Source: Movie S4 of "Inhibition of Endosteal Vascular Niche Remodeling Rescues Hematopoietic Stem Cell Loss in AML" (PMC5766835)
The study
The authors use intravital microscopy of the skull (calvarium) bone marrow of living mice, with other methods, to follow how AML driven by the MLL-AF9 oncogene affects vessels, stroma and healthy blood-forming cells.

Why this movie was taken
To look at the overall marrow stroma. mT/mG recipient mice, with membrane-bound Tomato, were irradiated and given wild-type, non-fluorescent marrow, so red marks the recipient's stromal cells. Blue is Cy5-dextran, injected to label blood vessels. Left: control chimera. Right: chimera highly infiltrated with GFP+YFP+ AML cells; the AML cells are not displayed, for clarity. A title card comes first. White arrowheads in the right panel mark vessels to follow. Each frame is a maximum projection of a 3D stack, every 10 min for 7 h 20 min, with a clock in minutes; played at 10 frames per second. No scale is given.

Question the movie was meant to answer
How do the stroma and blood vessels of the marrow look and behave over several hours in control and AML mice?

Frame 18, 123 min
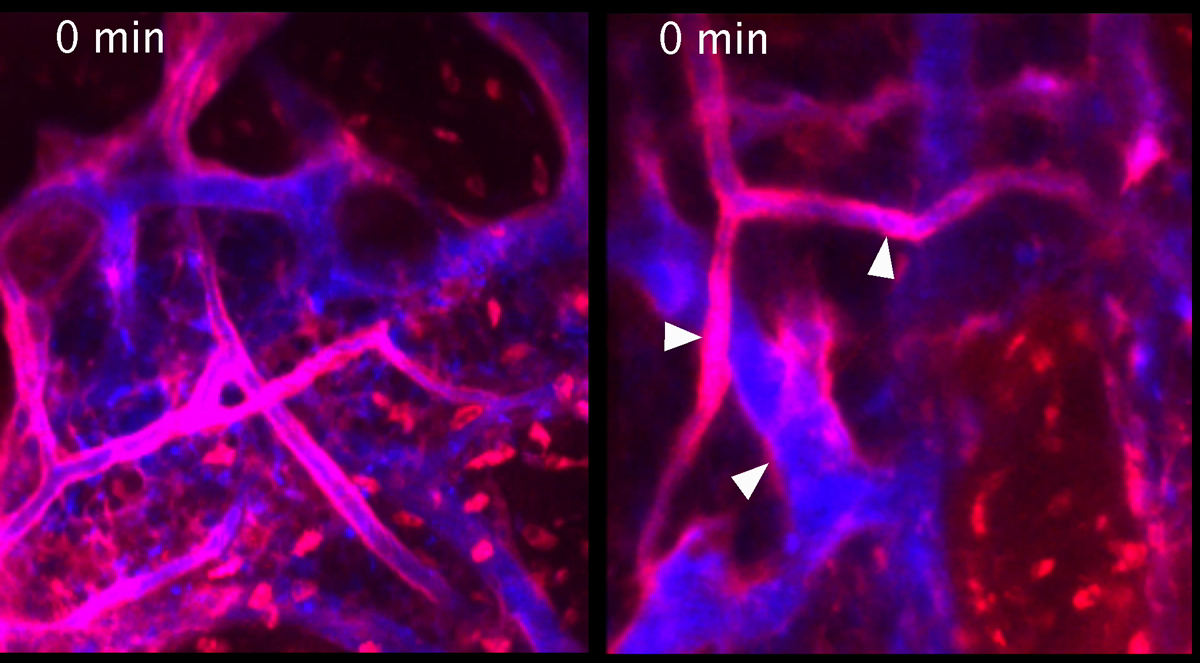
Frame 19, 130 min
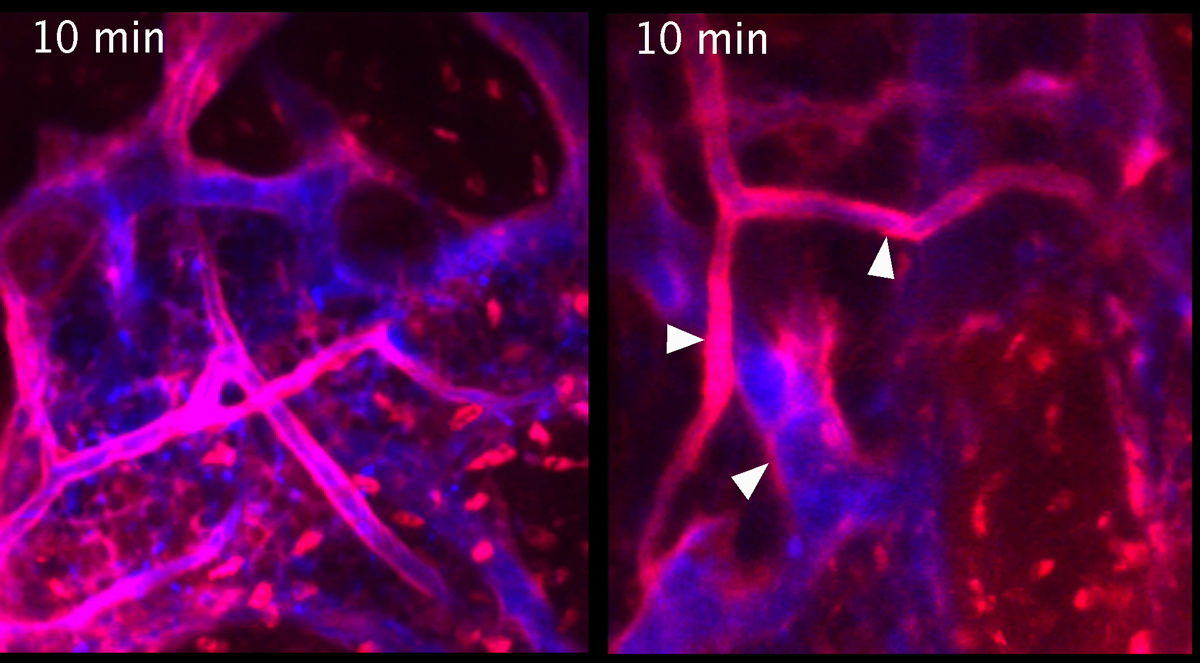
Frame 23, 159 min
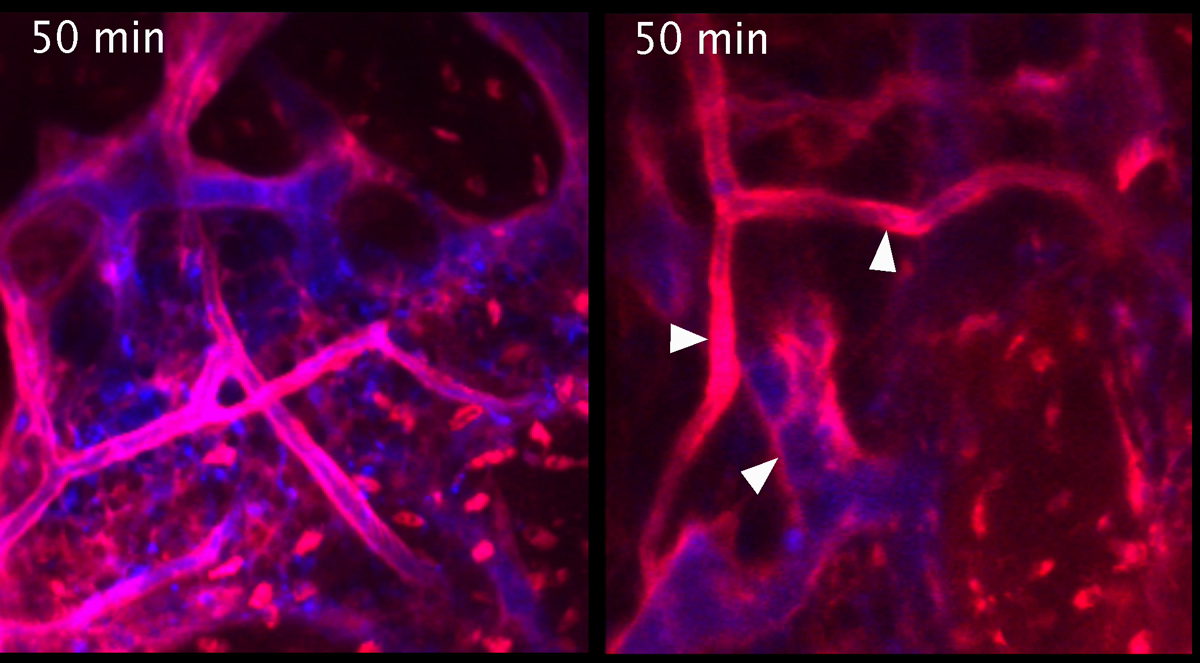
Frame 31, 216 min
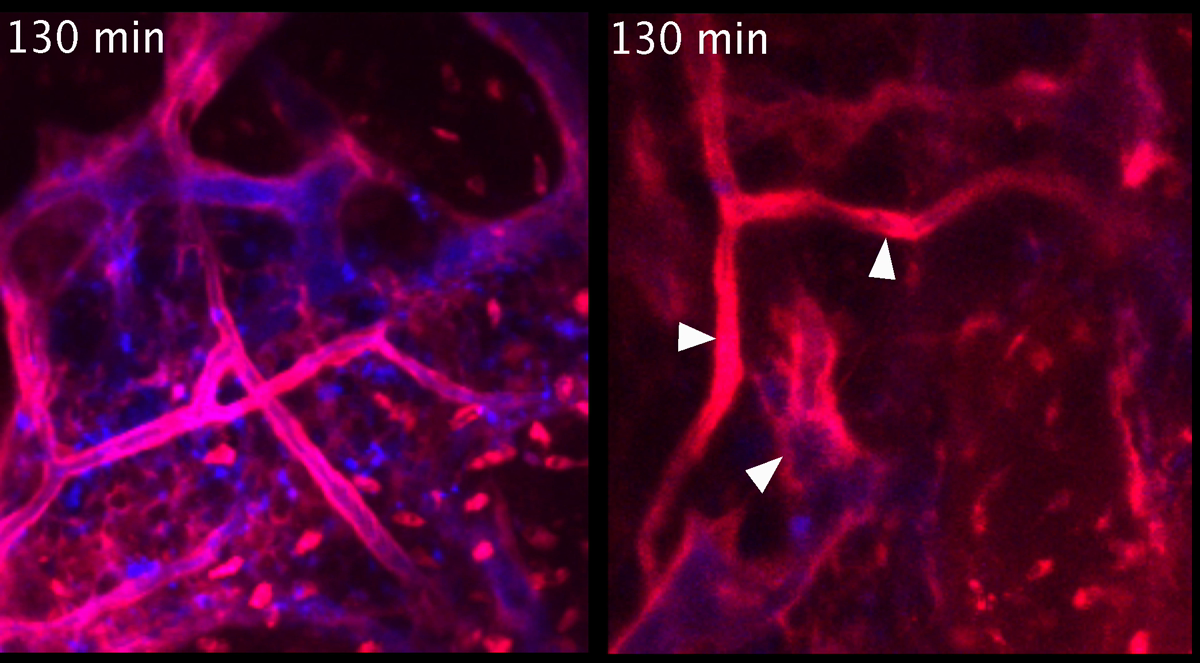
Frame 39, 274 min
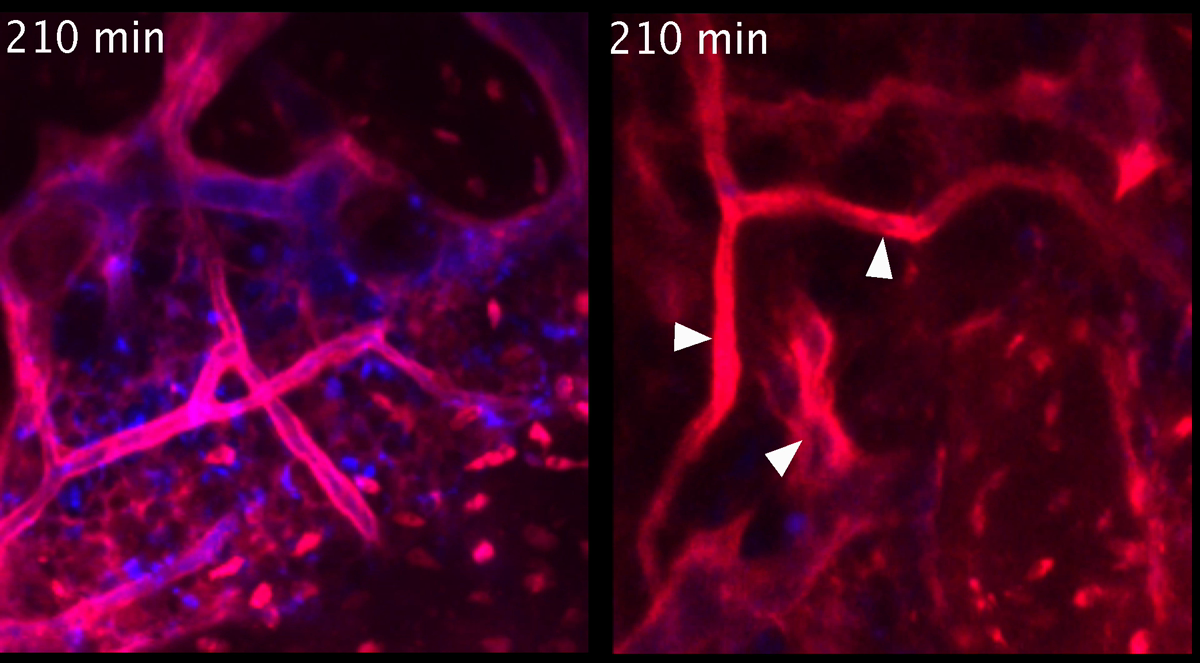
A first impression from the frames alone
The sinusoid collapses from one side while its opposite wall stays put. Seen: the thin Tomato wall facing the arteriole-like vessel moves inward from the first 50 min, while the thicker opposite wall barely shifts. At 410-430 min, when neighbouring vessels and bone cells are sharp again, only a narrow forked remnant is left. Lost blood pressure alone should let the weaker wall fold anywhere along its length. A consistent one-sided retreat could instead reflect directional pressure from hidden AML cells between the two vessels, a stiffer or better-anchored far wall, or endothelial retraction on one side. The direction is seen; the causes are inferred.

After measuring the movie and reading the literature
One leukemic marrow sinusoid narrows unequally
In one field of one living leukemic mouse, a wide marrow blood vessel narrowed over seven hours mainly because one wall moved inward while the wall nearer the tracked bone moved much less, as the surrounding marrow on the moving side also shifted the same way.

The decisive tests of cause cannot be run: the AML cells are hidden, there is no z-stack or flow, and tracer has fallen to bleed-through level by the end. What follows is a geometry of projected walls in one field of one mouse.

In that field the marked sinusoid narrows, and unequally. Osteocytes stay within one pixel. In six of six rows the wall facing the arteriole moves farther than the opposite wall, about +33 to +50 px against -16 to +4. At y=440 width falls from 65 to 24 px. Focus varies badly, but width changes little across the refocus at 160-180 min and stays small after 410 min.

The first description overstates this. Lower down, both walls first move together for two hours at constant width. Later the far wall also moves inward, by up to about 16 px at one level. The fork was present from the start as two struts, and a faint older wall survives at 410-430 min, so the upper part keeps roughly half its projected width.

Only one of three leukemic sinusoids shows this clearly. The lower one is ambiguous, and the left one shows a small, symmetric change. The one control sinusoid measured widened.

The wall is part of a wider movement. Patches that pass a return check shift right by a median of 14 px around the arteriole, 40 px at the near wall, 5 px at the far wall and 0.4 px over bone; control columns are within 0.7 px. I therefore favour graded movement of marrow toward a steadier region near bone, with narrowing of a perhaps poorly filled vessel (inference, about 50%). The arteriole-to-wall gap widens, so a push by the arteriole itself is unlikely. Cells filling that gap, or tissue drawn toward an emptying vessel, would look alike here.

The paper calls these vessels oscillating, suggests lost anchorage and plots vessel movement in Fig S4B; its tracking does not give wall side or width. Fig 2C shows narrower AML vessels, and Fig S1 adds no wall dynamics. The nearest known result is PMC7736317: semi-collapsed, intermittently closing marrow vessels in ALL. PMC5598545 gives static compression in AML, and PMC5735140 proposes passive vessel displacement in healthy marrow. What remains new is modest: a bone-referenced, unequal narrowing in a single vessel. The other movies are too short to repeat it. The original z-stacks with the AML channel, from all three leukemic mice, would decide.

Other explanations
1. Local push from unseen AML cells growing or collecting between arteriole and sinusoid, about 25%. For: gap about 40% wider, displacement largest at the wall. Against: cells are not shown; the lower part did not narrow for 120 min. Test needed: AML channel; not available.
2. Pressure loss with a weaker wall as sole cause, about 13%. For: tracer falls before most wall motion; displacement largest at the wall; intermittent closing in ALL (PMC7736317). Against: arteriole also moves; tracer also clears in control, more slowly. Test needed: fresh tracer and flow; not available.
3. Projection or depth effect, about 9%. For: z drift is real, out-of-plane motion is hidden, and the full lumen could lie at another depth. Against: width survives the refocus steps and bone stays registered. Test needed: z-stack; not available.
4. Endothelial retraction or death, about 3%. For: fragmentation occurs in AML (mmc3). Against: the Tomato walls converge with no fragments seen. Test needed: death reporter; not available.

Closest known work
Nearest: PMC7736317 (opened): calvarial marrow vessels in ALL mice are narrower, semi-collapsed and open and close intermittently, with lowered blood pressure. Same: leukemic marrow vessels closing during imaging. Differs: ALL, and no wall-by-wall, bone-referenced tracking in the passages read; its Video E6 was not seen.
PMC5598545 (opened): reduced vessel diameter and compression in AML xenografts, likened to solid stress; static.
PMC5735140 (opened): healthy marrow vessels shift and remodel, proposed passive displacement by surrounding cells; no leukemia.
PMC5766835 (source, opened): oscillation and narrower vessels.
Padera 2004 is cited in PMC5598545; not opened.
What is left as new: the unequal wall motion and graded tissue shift in this one field.

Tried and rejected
Drift: osteocytes fixed within 1 px. Refocus as sole cause: rejected for projected width, not for hidden depth. My earlier claim that two other AML sinusoids agree was withdrawn: one is ambiguous and one is not one-sided. Chained patch tracks without a return check slid along straight vessels and gave weak column medians (6.7, 2.2, -1.1, 0.3 px, all rows); repeated with a return check over rows 300-560. Control blue half-maximum width failed on competing peaks; red wall peaks used instead. Rows y=460-480 are spoiled by the moving arrowhead. No scale is given, so no micrometres. Literature searches for one-sided sinusoid closure found no direct match.

